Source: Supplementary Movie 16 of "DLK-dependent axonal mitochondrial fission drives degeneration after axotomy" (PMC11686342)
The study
The authors cut single axons of cultured human iPSC-derived glutamatergic neurons (i3Neurons, 10-14 days old) with an 800 nm two-photon laser, film them live, and test what the kinase DLK (dual leucine zipper kinase) does in the injury response.

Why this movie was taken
It belongs to a set in which DLK knockout neurons are given back either normal DLK or a mutant form. Here the knockout neurons express DLK-C127S-GFP, a mutant that cannot be palmitoylated, which hinders its proper localization and signalling. Green should be DLK-C127S-GFP and red a mitochondria-targeted red protein (probably mitoRFP; colours are not stated for this file). Single view of an axon. The clock appears to be min:s, 00:00 to 05:20, 65 frames, consistent with the stated 5 s interval. The methods state five images before the cut, then about 5 min after it. The cut site is not labelled. Scale bar 25 µm.

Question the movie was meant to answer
In neurons whose only DLK is this mutant, what happens, if anything, to the number, length and position of axonal mitochondria after the axon is cut?

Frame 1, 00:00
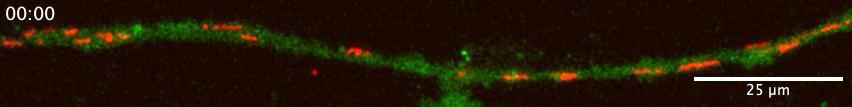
This human neuron's axon is still uninjured and keeps its mitochondria as separate, elongated organelles spaced along a continuous shaft. At this clock time the methods place it before the cut, and the shaft shows no break or swelling. The mitochondrial marker picks out roughly fifteen rods, many about 2-6 µm long, crowded in some stretches and separated by gaps of 10 µm or more in others. Such mitochondria supply ATP and buffer calcium locally. Kinesin and dynein carry some along microtubules while most stay docked, and their length reflects a balance of fusion and Drp1-driven fission; one frame cannot show which are moving.

DLK is a MAP3K that signals axon damage through JNK. In other neurons, palmitoylation anchors it to membranes and transport vesicles. Here the only DLK is C127S, which cannot be palmitoylated, and its GFP signal fills the shaft and a side process or crossing neurite at mid-axon rather diffusely, with few bright spots. That fits a largely cytosolic protein, although this resolution cannot exclude some membrane association.

Cutting will probably admit calcium, a trigger that can fragment or arrest mitochondria. The test is whether mitochondrial number, length and position change when DLK is present but poorly localized.

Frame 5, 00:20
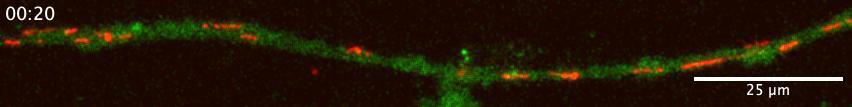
The axon is still in its uninjured resting state. Most of its mitochondria appear docked, but one is travelling. Over 20 s, across what should be the five pre-cut images, nearly every rod keeps its place, length and neighbours, including the crowded group at one end and the isolated ones along mid-axon. In other axons, anchors such as syntaphilin hold stationary mitochondria on microtubules; that probably applies here but is not tested.

Near the far end from that crowded group, a faint, thin mitochondrion roughly 10 µm long slides toward the crowded end. At 00:00 it bridges two brighter rods. By 00:10 it has left that gap and extends beneath a beaded rod, and by 00:15-00:20 its tip reaches the longest rod, which then seems to carry a thin tail. Tip and rear advance at about 0.4 µm/s, which fits motor-driven transport along microtubules; without knowing where the soma lies, the motor cannot be named. It could also be two thin mitochondria in file, and whether it fuses with the long rod is unresolved.

DLK-C127S stays diffuse along an unbroken shaft. This is the baseline: mostly docked organelles in an axon whose transport machinery still works.

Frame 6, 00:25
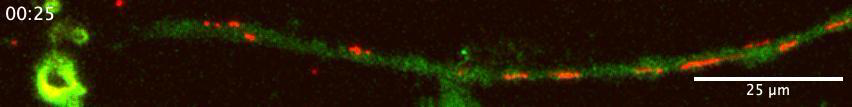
The axon has now been cut: within one 5 s interval, the shaft at the crowded-mitochondria end lost its continuity for at least 20-25 µm, out to the edge of the view, and the surviving shaft tapers to a faint stump. The mitochondria there are gone, leaving only a few scattered spots, so they were probably destroyed or ejected by the laser rather than transported. The bright ring beside the lesion shines in both channels, which suggests autofluorescent, laser-damaged material around a cavitation bubble, not DLK recruitment.

Beyond the stump the response has already begun. In the nearest group, roughly 8-17 µm away, a rod about 3 µm long contracts to under 2 µm, opening a gap from the small bead at its end. A constriction was visible there before the cut, so this may be fission or the parting of two touching organelles. Past the side process another mitochondrion shows a first faint neck. Farther rods keep their length, and the thin travelling mitochondrion's rear still draws about 4 µm toward the longest rod.

DLK-C127S has dropped to about two-thirds of its earlier level in the first 10 µm of shaft, while beyond about 30 µm it is unchanged. Leakage through the open end would fit; bleaching by the cutting laser could contribute. Which side holds the soma is unknown.

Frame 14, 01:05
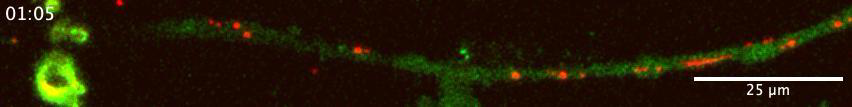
The mitochondria are rounding up and some are coming apart, and the change sweeps along the whole axon in view within about half a minute. In the group closest to the stump, short rods become compact spots by about 00:40. Beyond the side process, a rod roughly 4 µm long contracts to about 2 µm by 00:50 with no visible daughter. Its neighbour divides: the neck seen at 00:25 deepens, a small daughter is separate by 00:35, and it moves to about 3.3 µm from the parent by 01:05. Farther on, a beaded rod parts into two spots between 00:35 and 00:45, and one near the far end becomes round by 01:00. The longest rod still keeps its 6 µm body and thin tail.

Most positions hold, though the outermost spot at the stump shifts about 0.8 µm inward and a dim mitochondrion where the side process meets the shaft fades from view by 00:40. Calcium spreading from the wound is a likely trigger. In other cells, calcium can reshape mitochondria through Miro1 without Drp1 [PMC6798875], which fits shortening without daughters; the clean split looks more like fission, although a thin tether could escape notice.

DLK-C127S does not gather at the stump. It is being lost from it: about half remains over the nearest 25 µm, about two-thirds at 30-40 µm, and nearly all beyond 75 µm. Mitochondria there stay sharp, so defocus is not the cause. A freely diffusing protein leaking from the open end would do this. Both rounding and at least one division proceed without palmitoylatable DLK.

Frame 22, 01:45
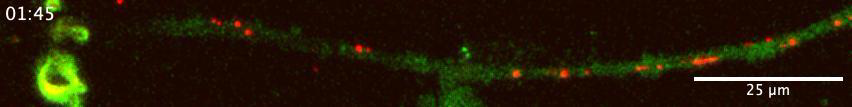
The longest mitochondrion, well beyond the side process, is now shortening as well, so the shape change has reached the last clearly elongated organelle in view. Together with the thin tail that joined it before the cut, it goes from about 8 µm to 4.5-5 µm, most of it by 01:40. The tail is drawn in and the body itself contracts from both ends, with no daughter left behind. This argues for contraction rather than fission, probably driven by calcium or by loss of microtubule attachment. Part of the shortening may be the tail mitochondrion sliding alongside or fusing.

Most mitochondria closer to the cut are already compact and barely change, so rounding appears to stop once complete. The exception is the pair of spots nearest the stump, which draws together from about 1.2 to 0.8 µm and nearly touches. Beyond the side process, the small daughter drifts about 0.5 µm farther from its round parent by 01:25, then holds, which supports true separation.

The stump does not retract, yet DLK-C127S keeps thinning out: it falls to roughly 45-50% of its pre-cut level over the nearest 30 µm and to about 70% at 45 µm, with the far end unchanged. Rounding has therefore run well ahead of the DLK loss, so local depletion of the mutant cannot be what makes distant mitochondria contract.

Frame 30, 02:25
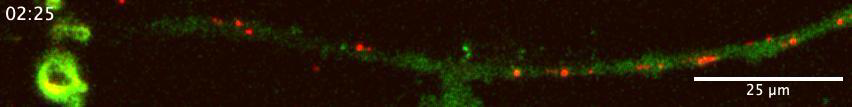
The mitochondria have largely settled into their contracted form, and the injury response in this axon is now slow. The longest one shortens only from about 4.5 to 3.5 µm in 40 s, far less than in the preceding interval, with no daughter released. Most of the rounded ones toward the stump keep their number, shape and place; the two spots nearest the stump have dimmed and can hardly be told apart, which could be fusion, contact or simple overlap. Rounding that slows without reversing suggests that whatever drove it, probably calcium, has done most of its work, and the organelles have not re-elongated.

The small daughter past the side process creeps another 0.5 µm or so from its round parent, to about 4.3 µm. Such a gap makes a persisting tether less likely, though the step is small enough for passive drift.

DLK-C127S is approaching a floor of about 40-45% over the 25 µm nearest the stump, and the stump does not retract. Loss that slows before reaching zero could mean that the membrane has resealed or that some of the protein is bound. One small GFP spot a few micrometres from the mitochondrial pair between stump and side process now stands out because the diffuse signal around it has fallen while its own brightness has not changed. It may be an aggregate, a membrane-bound remnant or an autofluorescent lysosome, but it is not new recruitment.

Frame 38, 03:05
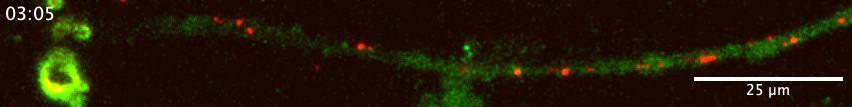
The axon has entered a plateau: its mitochondria remain contracted and docked, with no clear fission, re-elongation or directed transport over these 40 s. The longest one stays at about 3-3.5 µm, so its shortening has nearly stopped, and the compact mitochondria on both sides of the side process keep their places. A lasting shape change without a return to rods suggests that the condition driving it, perhaps raised calcium or lost membrane potential, has not been reversed, or that recovery takes longer than minutes.

The small daughter past the side process stops drifting away from its round parent, which fits slow passive displacement better than motor-driven transport. A faint mitochondrial signal appears where the side process meets the shaft at 03:00 and 03:05. A mitochondrion sat there before the cut and faded within 15 s of it, so this is more likely that organelle returning briefly to focus than a new arrival.

DLK-C127S stays low near the stump and nearly unchanged at the far end, with no sign that the depleted stretch refills from the rest of the axon. The stump neither retracts nor swells.

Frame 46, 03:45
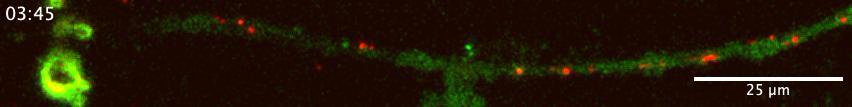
The injured axon stays on its plateau. Over these 40 s, its mitochondria neither divide further, re-elongate nor travel, and the longest one holds at about 3 µm. The mitochondria nearest the stump and the pair before the side process keep their places. The round body past the side process and its small daughter also remain a fixed distance apart. Even short back-and-forth runs are absent, which fits organelles that are docked or stalled, perhaps through calcium acting on Miro or local microtubule loss. Before the cut one thin mitochondrion was moving at about 0.4 µm/s, and nothing comparable is seen now. Because most were already stationary and that one had just reached the longest rod, arrest by injury remains possible rather than shown.

The faint mitochondrial signal where the side process meets the shaft is gone again by 03:10 and does not return as a distinct organelle, as expected of a brief change in focus.

DLK-C127S remains diffuse and low near the stump, and its small spot near the mitochondrial pair stays in place, unlike a transported vesicle. The stump neither retracts nor swells.

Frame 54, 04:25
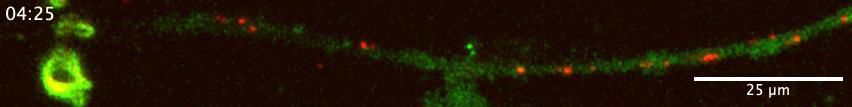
The axon stays on its plateau, and no late division is seen. The dim mitochondrion between the round body past the side process and the longest mitochondrion is a rod with a small spot on its side away from the cut, about 3 µm apart centre to centre. The two have been distinct since before the cut, so they are two neighbours, or a rod and a bead on a thin link, rather than products of this injury. The spot does edge outward by about 0.4 µm during this interval, too little and too slow for motor transport. Both look faint because the mitochondrial marker is fading everywhere, including in a spot outside the axon, as expected of bleaching.

Elsewhere, the mitochondria remain compact, and the longest stays near 3 µm. The whole field, wound debris included, shifts together by about 0.3 µm, which is drift rather than transport. Four minutes after the cut, none has re-elongated.

DLK-C127S does not gather at the stump or the mitochondria, and near the stump it remains at about 40% of its pre-cut level. Its small spot near the mitochondrial pair only flickers in place.

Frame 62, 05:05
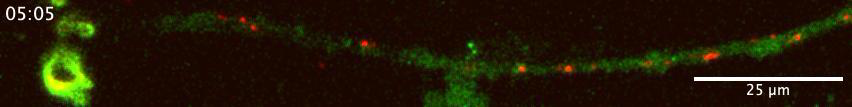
The axon remains on its plateau nearly five minutes after the cut, with compact mitochondria that neither divide further, re-elongate nor travel. The longest holds near 3 µm, and the small daughter past the side process keeps its distance of about 4.3 µm from its round parent. The dim rod and spot farther on also keep their spacing, near the detection limit. A shared shift of about 0.3 µm is again drift.

DLK-C127S shows no build-up at the stump or on mitochondria, and the stretch near the stump has not recovered its signal. The two bright GFP puncta beside the shaft, opposite the side process, are static and were there before the cut, so they do not behave like transported vesicles.

So far, the injury response here is mostly lasting contraction in place, with one clear division and two beaded rods that came apart, all within about 20 s of the cut. Whether palmitoylated DLK would add fission needs the normal-DLK rescue for comparison.

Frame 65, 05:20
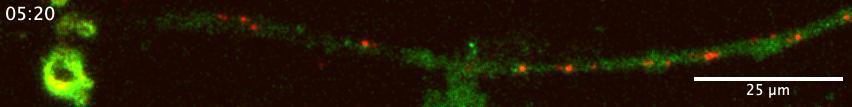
The injured axon ends the recording still on its plateau. Over the last 15 s, its mitochondria do not divide, re-elongate or travel; the longest stays near 3 µm. The GFP puncta opposite the side process vary from frame to frame, as they have throughout, without a trend.

Five minutes after the cut, nearly all surviving mitochondria keep their positions but are shorter and rounder. Their number has risen by one clear division and perhaps two partings of beaded rods, partly offset by the two spots nearest the stump, which drew together. They still hold the targeted red protein as compact bodies, which suggests they contracted without bursting; whether they keep their membrane potential or make ATP was not measured.

DLK-C127S ends diffuse but unevenly spread: about 40% of the pre-cut level over the nearest 25 µm, about three-quarters at 45-50 µm and nearly all at the far end. Contraction therefore occurs without visible DLK recruitment and extends well beyond the depleted stretch. The sparse fission would fit a need for palmitoylated DLK, but one axon cannot establish that. Slower DLK-JNK effects, such as transcription, lie beyond this time window.

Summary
This human axon keeps most of its mitochondria docked, and their length reflects fusion, fission and attachment to the cytoskeleton. From 00:00 to 00:20, before the cut, separate rods about 2-7 µm long hold their places in an unbroken shaft, while one thin mitochondrion travels at about 0.4 µm/s until it reaches the longest rod. By 00:25 the laser has removed at least 20-25 µm of axon, and the mitochondria there are lost, probably destroyed or ejected.

The survivors then contract almost in place. Those nearest the stump are compact by about 00:40, and one more than 100 µm away is round by 01:00. The longest, with the thin tail it gained, shortens from about 8 µm at 01:05 to 4.5-5 µm by 01:45 and about 3 µm by 03:45. Entering calcium is a likely trigger, though calcium was not imaged. From about 02:25 change is slight, and nothing re-elongates or travels by 05:20.

DLK-C127S stays diffuse, with no recruitment to the stump or mitochondria, as expected if the mutant cannot attach to membranes. It is lost progressively from the stump end.

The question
The movie answers this partly. Length changes clearly: surviving rods at 00:00 are shorter and rounder by 01:05-02:25 and remain so at 05:20. Position hardly changes apart from the loss at the cut, the thin mitochondrion already moving before it, and small shifts of about 1-2 µm. Number beyond the lesion rises a little: one mitochondrion past the side process divides at 00:25-00:35 and its daughter ends about 4.3 µm away. Two beaded rods, already constricted before the cut, also come apart, by 00:25 and 00:45. Against this, the two spots nearest the stump draw together. Unresolved tethers or overlap could affect these counts.

Contraction and at least one division therefore occur without palmitoylatable DLK. In the companion movies, a normal axon's long mitochondria break into many pieces, while a knockout axon's shorten with few divisions, as here. The single normal-DLK rescue axon, whose mitochondria start short, shows no clear rise in number either, so these single axons cannot show that fission needs palmitoylated DLK.

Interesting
1. Contraction order does not follow distance alone. At 01:05 mitochondria beyond the longest one are already round, while it remains extended. Long organelles may resist longer or be better anchored. Confidence is moderate; simultaneous calcium imaging, with mitochondrial length and distance from the cut measured across many axons, would separate these effects.

2. Mitochondria shorten strongly with few daughters and stay put. This may be fission-independent rounding, as calcium can cause through Miro1 in other cells [PMC6798875], or osmotic swelling; in chick sensory axons, cutting does raise Drp1-dependent fission [PMC8209475]. Confidence is high for the shape change, low for the mechanism. Drp1 loss, calcium-insensitive Miro1, a membrane-potential dye and super-resolution imaging could test it.

3. DLK-C127S drains from the cut end. Over the nearest 25 µm it falls to about two-thirds to 85% at 00:25, about half by 01:05 and about 40% by 02:25, while the far end keeps nearly all of it. The shaft there does not narrow measurably and its mitochondria stay sharp, so uniform bleaching, thinning and defocus explain it poorly. Leakage of soluble protein before resealing is likely; local degradation or quenching is possible. In a companion movie DLK-S302A, which keeps the palmitoylation site, is punctate and largely stays in place, which fits membrane attachment. Rounding reaches mitochondria where DLK-C127S is unchanged, so the two responses are separable. Confidence is high for the loss, moderate for leakage; an inert cytosolic fluorophore and a dye-entry assay would test it.

